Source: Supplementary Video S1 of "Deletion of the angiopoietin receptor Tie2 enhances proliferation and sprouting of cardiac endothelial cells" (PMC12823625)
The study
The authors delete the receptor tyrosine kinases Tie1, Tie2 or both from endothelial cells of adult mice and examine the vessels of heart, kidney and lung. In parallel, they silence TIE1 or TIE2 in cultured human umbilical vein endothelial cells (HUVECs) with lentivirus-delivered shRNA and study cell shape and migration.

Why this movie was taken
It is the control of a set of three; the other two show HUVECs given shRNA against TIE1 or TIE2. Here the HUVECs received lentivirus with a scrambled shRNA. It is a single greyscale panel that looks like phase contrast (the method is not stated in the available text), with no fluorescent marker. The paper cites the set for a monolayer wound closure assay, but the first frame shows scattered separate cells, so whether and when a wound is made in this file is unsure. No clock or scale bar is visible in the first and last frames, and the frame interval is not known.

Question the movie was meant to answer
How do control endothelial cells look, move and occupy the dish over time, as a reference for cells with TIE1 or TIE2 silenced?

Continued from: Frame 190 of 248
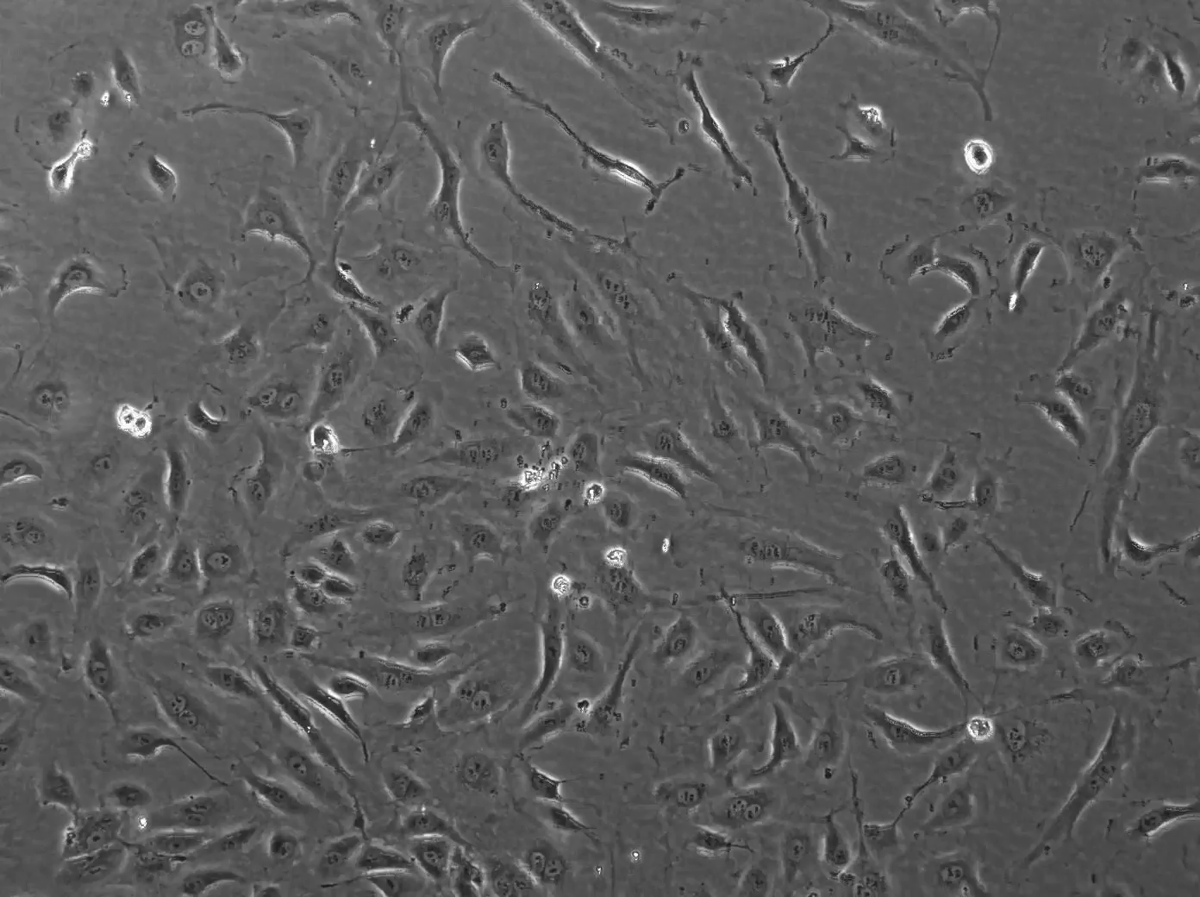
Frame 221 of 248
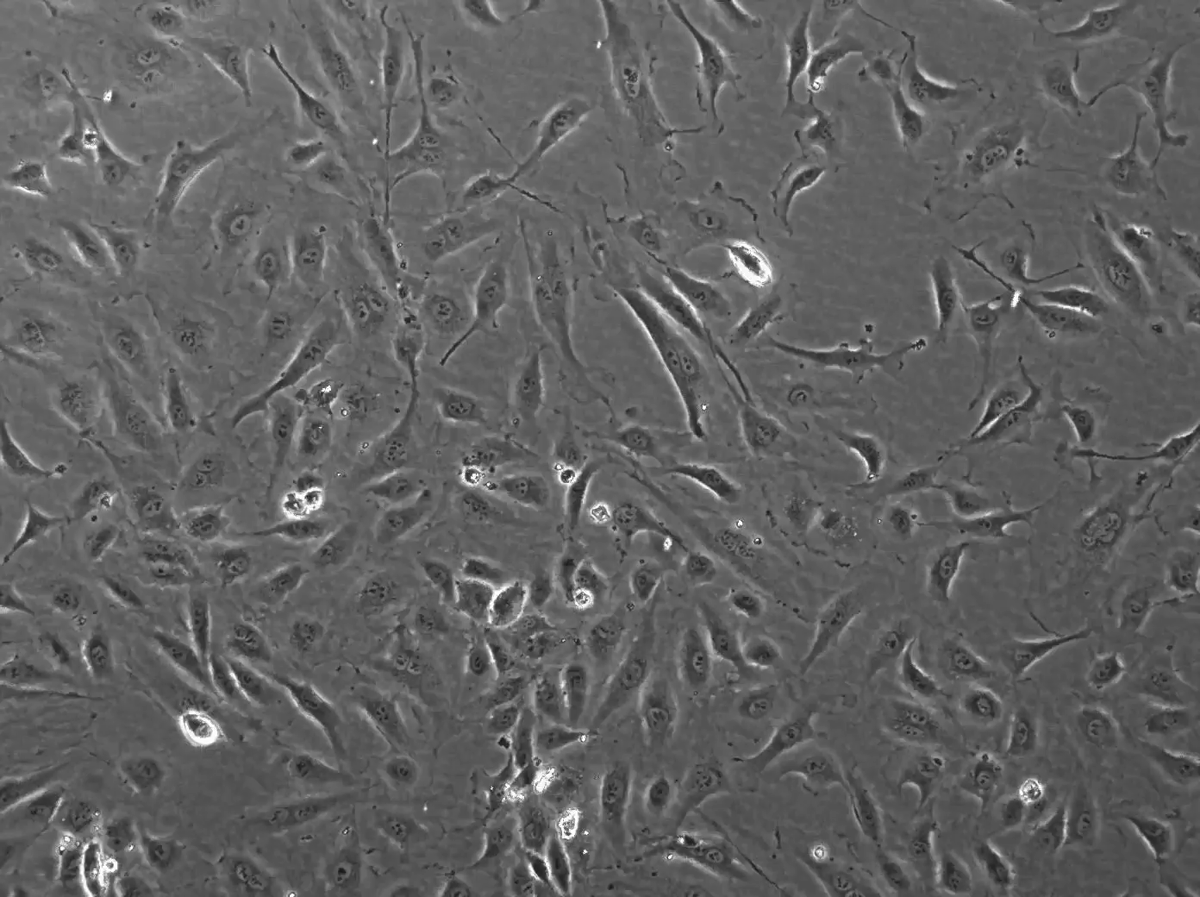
The control HUVECs are approaching confluence on the left and along the bottom, yet they still divide there. The upper left is now well occupied, and only the upper right keeps wide gaps. Smooth spheres and doublets at the left edge and upper right give way to flat cells within about five to ten frames, and two refractile ovals right of centre do the same, as expected of mitotic respreading.

Crowding now brings more lasting order in places: a band of parallel spindles above centre persists throughout, with the long binucleate cell as its axis and neighbours lying along its flanks. Steric guidance and adhesion along that one large, slow cell could set the direction for the rest. A radial array at the left edge, however, forms and dissolves. In the sparse region, several spindles meet tip to tip in a star.

Near the lower centre, division and probable death lie almost side by side. A thick, bright-edged cell becomes oval, cleaves and flattens as two daughters, and later a sphere next to them does the same. In between, elongated neighbours on their flank become a lobed, blebbing string, then separate bright bodies that do not respread in this interval. Death is plausible there, but blebbing cells have recovered before. The scattered central granules have dwindled, perhaps dispersed or engulfed by neighbours.

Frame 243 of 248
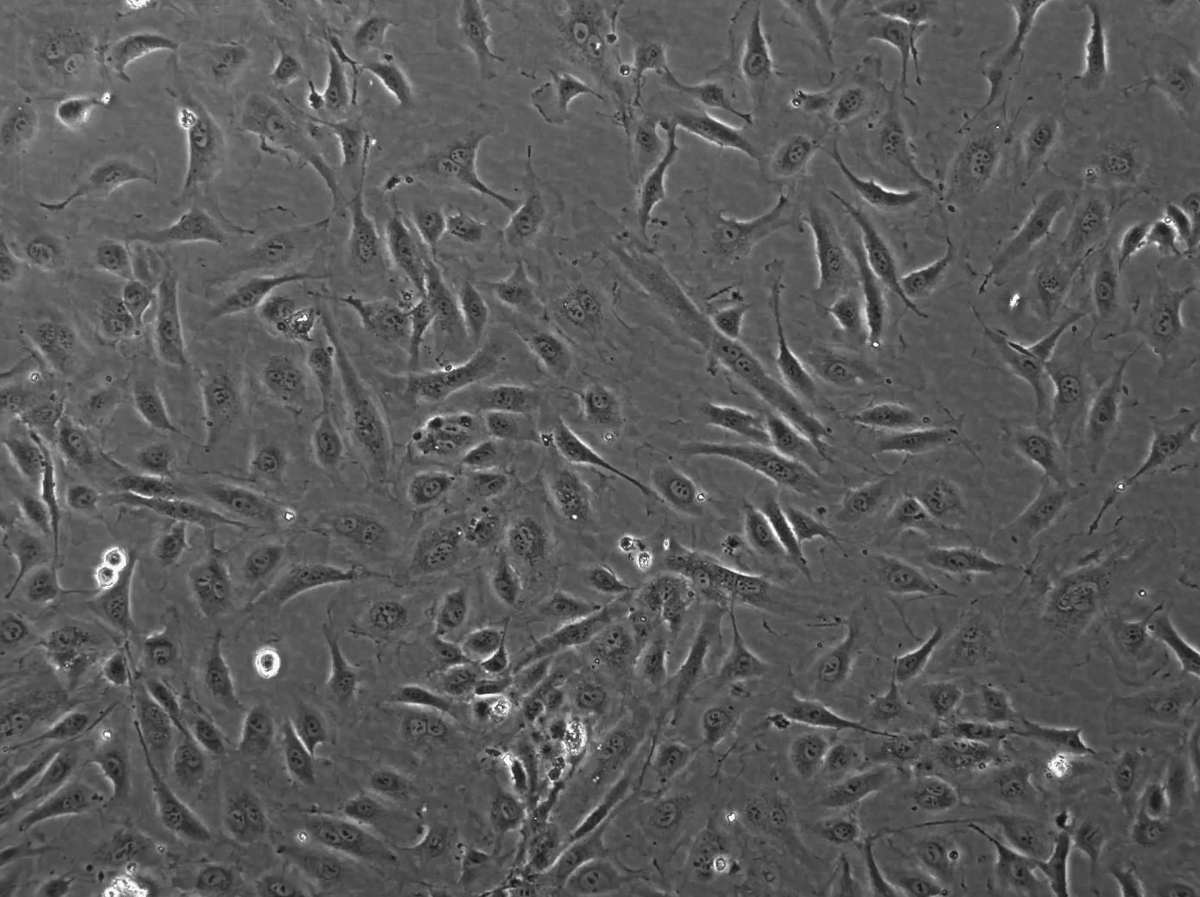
The control HUVECs are still dividing as they near confluence, so even in the crowded areas contact has not yet stopped the cell cycle. The refractile oval cell right of centre becomes a sphere with a dark bar, probably a metaphase plate, and then an equal doublet. Two doublets above and left of centre are gone three frames later, replaced by flat cells. A fresh doublet and a sphere now stand in the packed left side.

Death has become the better reading at lower centre: bright lobes persist there and leave granules among crawling neighbours. A granular body at lower right also fails to respread. One cell left of centre contains dark round inclusions, perhaps engulfed debris or vacuoles.

The band of parallel spindles keeps its orientation while drifting rightward. The long binucleate cell stays at its core, one broad member beside it loses its alignment and other spindles come to lie along it, so the direction probably persists because this one cell holds it and passing neighbours adopt it. The upper-right star, by contrast, becomes a branched chain and disperses. Large flat cells at the right barely move, probably held by extensive adhesion. Open substrate remains at the upper right, and no wound is visible.

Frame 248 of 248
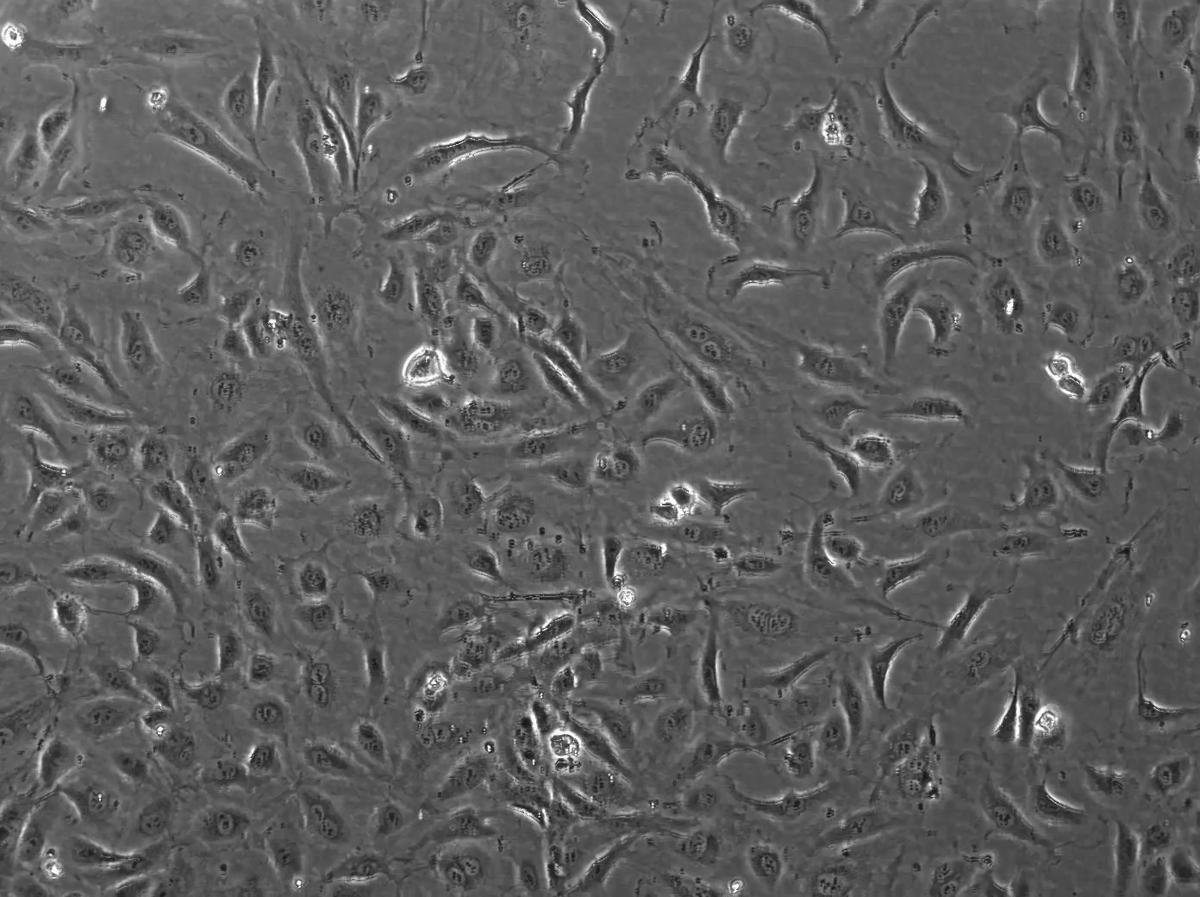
The control HUVECs are still dividing and rearranging as the recording ends, crowded but not joined into a quiescent monolayer. The doublet and sphere in the packed left side give way to flat cells within two frames, as expected of mitosis. A doublet near the top right appears and is gone again by the end, and a new one stands at the right, while a bright, contracted cell left of centre could be rounding for mitosis or detaching.

The parallel spindle band keeps its diagonal but loosens into fewer, broader cells. A broad cell with two adjacent nuclei still lies along its axis in the last frame, probably the same binucleate cell, undivided through the whole recording. Granular bodies at lower centre and lower right still fail to respread, strengthening the case for death. The cell with dark inclusions soon loses them or leaves, so engulfment remains untested.

Crescent-shaped and tailed cells still border open substrate at upper right, so that side has not closed. Compression ghosting exaggerates some thin outlines in these last frames. No wound is made at any point, making this a baseline for spreading, division and dispersal rather than closure.

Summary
Control HUVECs turn a sparse scatter of attaching cells into a crowded but unsettled population by spreading, crawling and dividing. At frame 1 most are round and refractile; by frame 10 most have flattened and many are losing radial symmetry, and by frame 23 spindles, tailed cells and broad, ruffled sheets coexist. Probably integrin adhesion and Rac-driven actin extend the front, while RhoA–myosin contraction retracts the rear. Mitosis is recognisable from about frame 13 to the end as rounding, a doublet, then two flattening daughters. A dense lower-left patch is established by frames 78–81, reaches the centre by 158, and leaves mainly the upper right open by 221–248; the textured, cell-covered area rises from roughly 14% to 51%, a measure that misses the thinnest lamellae. Contacts form throughout but mostly come apart; crowding brings local alignment without a sealed sheet. Cell loss is slight: one central cell clearly dies and crumbles (175–190), whereas several blebbing cells recover. Only 149 of the 248 frames are distinct, repeats following a regular two-in-five pattern. If mitotic rounding lasts about an hour, distinct images are roughly half an hour apart and the film spans perhaps three days, but this is a guess.

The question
The movie answers it partly. Control cells spread early (frames 1–10), then vary between spindles, crescents and broad sheets (23, 81). They move mostly as individuals, repeatedly switching polarity and partners, and occupy the dish through division as well as migration (81, 158, 248). This gives a useful qualitative baseline for shape and dispersal. It does not show wound closure: cells start scattered and no wound is made. Speed cannot be calibrated without an interval and scale, and migration would need separating from proliferation.

The two silencing movies make the control's use clearer and its limits too. The TIE2-silenced cells become much longer, thinner spindles by frame 78, while the TIE1-silenced field keeps about 40–55 bright, compact bodies from frame 50 onward against about 5–21 in the control. But both start denser and more unevenly seeded, the TIE1 field most of all, and there is one field each, so neither occupancy nor survival can be compared directly.

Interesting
First, division persists in crowded areas (frames 190–248). Junctions may be too immature, or growth factors too strong, to impose contact inhibition. I am confident about division, but not its cause. EdU labelling with VE-cadherin and YAP staining against local density would test this, with longer recording past confluence.

Second, one large cell has two nuclei from about frame 8, can be followed to at least frame 243 without dividing, and becomes the axis of a parallel spindle band that outlasts changes in its neighbours (about 190–248). Another binucleate cell does round up and cleaves into unequal lobes (88–95). Two nuclei thus do not fix a cell's fate; ploidy, senescence or strong adhesion could keep the first from dividing. I am fairly sure of the nuclei and the tracking, less that this cell guides the others. Histone and membrane reporters, DNA content and senescence markers would test its state; removing that cell by laser would test guidance.

Third, blebbing is usually reversible here: cells that look apoptotic respread (28–33, 58–73, 81–90), while the cell that dies turns granular within one image and never spreads (175–190). Probably contraction competes with weak adhesion, with death only one outcome. Since TIE2 supports survival through AKT and cooperates with integrins in adhesion (PMC5047623), the ratio of recovery to death could be a sensitive readout of silencing. A caspase reporter with and without ROCK inhibition would separate the two fates.

